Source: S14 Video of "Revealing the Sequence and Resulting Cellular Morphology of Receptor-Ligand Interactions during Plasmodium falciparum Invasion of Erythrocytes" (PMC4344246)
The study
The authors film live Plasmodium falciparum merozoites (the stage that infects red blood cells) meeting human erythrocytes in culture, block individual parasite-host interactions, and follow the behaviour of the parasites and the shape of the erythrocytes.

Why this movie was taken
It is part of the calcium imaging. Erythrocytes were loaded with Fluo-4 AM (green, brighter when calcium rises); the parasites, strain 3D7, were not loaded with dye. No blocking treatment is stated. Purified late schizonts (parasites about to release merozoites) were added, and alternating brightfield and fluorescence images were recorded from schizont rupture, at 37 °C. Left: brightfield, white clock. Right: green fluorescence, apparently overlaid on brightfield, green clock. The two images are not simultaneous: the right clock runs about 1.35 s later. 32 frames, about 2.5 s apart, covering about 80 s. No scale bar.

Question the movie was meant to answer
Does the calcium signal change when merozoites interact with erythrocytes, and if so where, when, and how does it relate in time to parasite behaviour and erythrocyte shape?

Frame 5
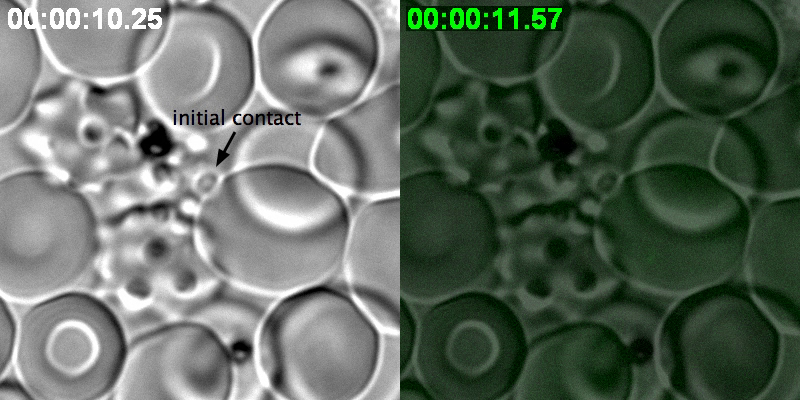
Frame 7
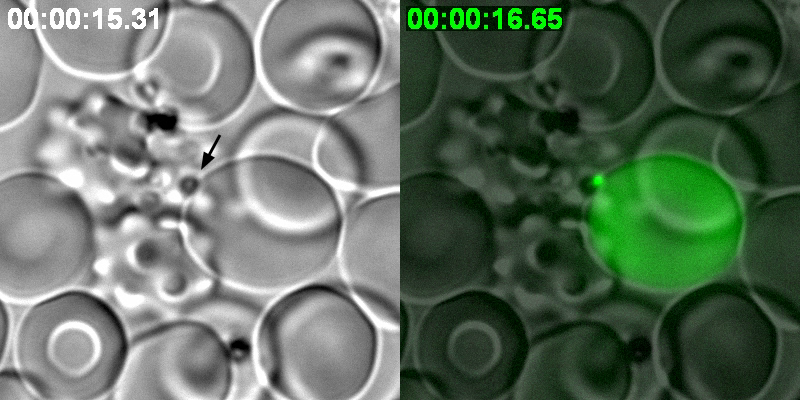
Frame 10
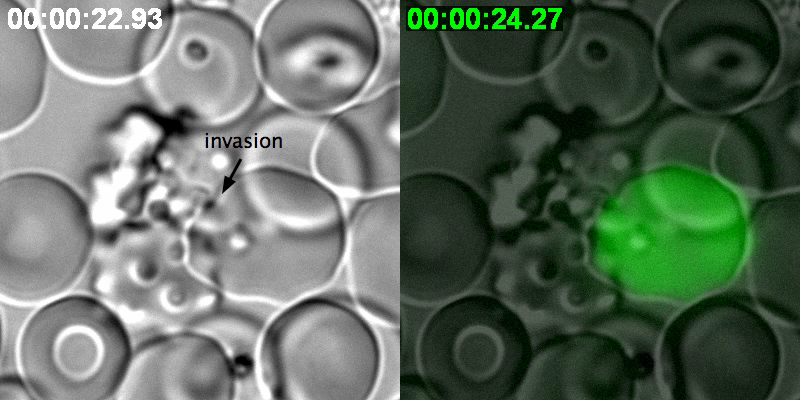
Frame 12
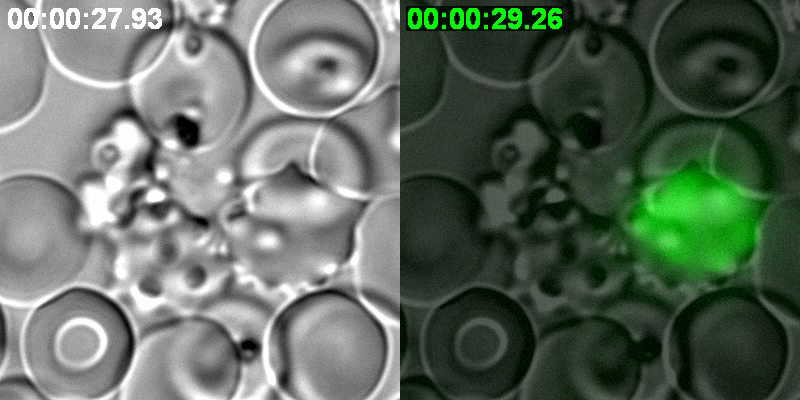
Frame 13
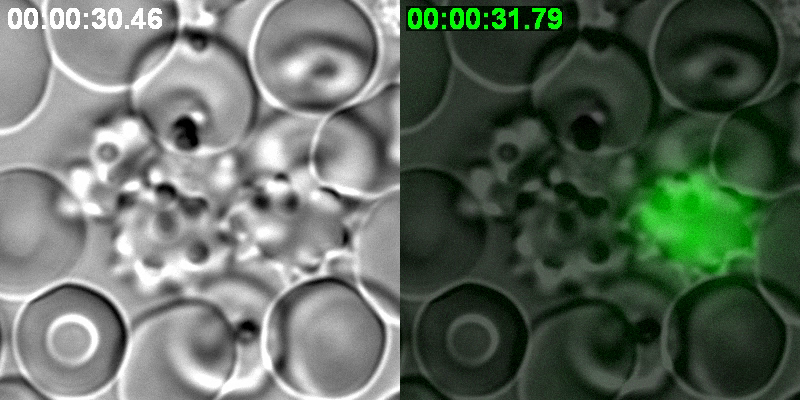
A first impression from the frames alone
An unmarked second body reaches the host as calcium rises and may be a second trigger. A bright, merozoite-sized patch appears just inside the rim at 12.78 s, one frame before or at the first Fluo-4 rise. It resolves as a ring at 20.39 s, turns bright again and lies further onto the face by 22.93-27.93 s. It lies on the same side of the cell where the first Fluo-4 image is strongest. The parasite-side gradient therefore cannot by itself assign the calcium rise to the marked merozoite; two parasites may have engaged. The spot at the marked merozoite favours that one, but does not exclude the other.

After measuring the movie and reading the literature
Unmarked second parasite-like body near first calcium rise
In this single event, a second merozoite-sized body lies over the invaded red cell as its calcium rises, but the only clear early calcium spot is at the merozoite the authors marked, so that one is the likelier trigger, although the spread of calcium through the cell cannot decide it.

What cannot be settled comes first. This is one event, without depth, with fluorescence merged into brightfield and images about 2.5 s apart. The gradient test the first reader proposed was run and was indecisive. The cause of the calcium rise is therefore inferred.

The second body is seen. It is absent inside the rim in frames 1-5 and found in 6 of the 7 frames 6-12, as a merozoite-sized ring in frame 9. It is not detected in frame 7, so one continuous body is an inference. Its focus and position change. A merozoite from the same rupture, on or over the host face, is the natural reading; contact is not shown.

The host goes from background to about 60% of plateau within one frame, brighter on the parasite side (76 against 52). The reader was right that this cannot name the culprit. The marked spot fits better in 3 of 3 unmasked fits, the body in 3 of 4 masked fits, and the masked centre runs outside the cell.

The punctate signal separates them better. The marked merozoite has it in 4 of 4 frames 6-9, at 59-116 above the cell. Near the body no significant peak appears in 4 of 5 frames, although planted spots of amplitude 30 are found in 90-100% of trials there; amplitude 20 is often missed. Against this, the body's local excess is weakly positive in 6 of 6 frames, frame 8 is borderline, and frame 11 passes the threshold, 12.7 s after the first bright image in a crenating cell. The overlay blend can create such residues.

Two other movies show bystanders. In S11, one cell with four attached merozoites has a spot at 1 of 4 one frame before its cytosol fills (0.9, then 45.6, 85.5, 102.4), though with R1 peptide and a dye-stained culture. In S1, untreated 3D7, a cell carries a bright body in sampled frames from 10 to 33 s, then none, and is not an echinocyte at 90 s; another cell carries two labelled merozoites. Such bodies are ordinary.

The paper reports the flood as spreading from the invasion site in 5.2% of invasions, citing this movie; the body was not found in its text, Figs 5-6 or labels. Later papers place the spot at the engaging merozoite's apex. I assign this rise to the marked merozoite at about 85%. What remains is a modest caveat on one movie.

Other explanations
(1) The second body triggered or helped trigger the rise. FOR: on the brighter side at first rise; in the masked fits with the empirical blend the body centre fits slightly better than the marked spot (R2 0.81 v 0.80; 0.87 v 0.84), and in 3 of 4 masked fits overall; frame 11 green peak. AGAINST: marked spot fits better in 3 of 3 unmasked fits (0.77-0.81 v 0.72-0.80); no significant early spot at the body. About 12%.

(2) The gradient alone identifies the marked merozoite. FOR: uphill direction -146 to -151 degrees against -149 for the marked spot and -166 for the body. AGAINST: fitted centre is (226-234,198) unmasked, nearer the body's position than the spot; after masking it runs outside the cell, and half-samples prefer the spot in only 27-77%. Planted sources were recovered to about 25 px, comparable with the 30 px separation. Not supported: the first reader's caution about the gradient is correct.

(3) Membrane dimple or optical effect. FOR: undetected in frame 7. AGAINST: ring in frame 9, absent in frames 1-5. About 10%.

(4) Merozoite outside the host plane, never touching. FOR: focus changes, position shifts. Cannot be tested without depth. About 40%; compatible with the best explanation.

(5) The green patch at the body is brightfield bleed-through of the overlay. Supported: dip in G-R, peak after screen unblending.

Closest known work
Nearest: PMC4344246 (opened; source). Same flood, attributed to the invasion site. Left as new: only that a second, unlabelled merozoite-like body lies over the host in this one movie, a caveat to its use as a single-parasite event.

PMC10393984 (opened): P. knowlesi, apical Fluo-4 spot in 17/18 invasions, faint cytosolic spread in 5/18, spot proposed as a commitment marker. Same spot-and-spread pattern; differs in species and no two-parasite attribution in the passages found.
PMC8206130 (opened): lattice light-sheet, apical flux in 89% of cases (n = 28) and single-plane imaging blamed for 45%. Same apical spot; differs in not addressing two merozoites in the passages found. It weakens any negative from this single-plane movie.
PMC4687929 (opened): no match for the terms searched.
PMC2816683 (not opened; abstract only): calcium inside merozoites.
Searches 19, 20, 22, 23, 28, 34 found no paper on attributing an erythrocyte calcium flood among several merozoites; a limited search.

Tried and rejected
Raw G-R as fluorescence: the overlay is neither purely additive nor screen (dG/dR about 0.95 outside, 0.70-0.80 inside the bright cell). Source by radial fit: unstable after masking and dependent on blend and reference frame. The body's green patch as its own spot: positive in 6 of 6 frames but each at most about 2 SD, and 1 of 5 frames passes the wider search. Central dark disc of frames 14-32 as the internalised second parasite: the neighbouring echinocyte has similar discs. Rise speed for one versus several merozoites: cannot be run, only 2 floods in the movies opened. Automated flood search: recovers the S11 flood (3597 and 3737 px at frames 26-27); S13 at most 1152 px and S15 159 px, which I read as cell movement or noise without checking each.

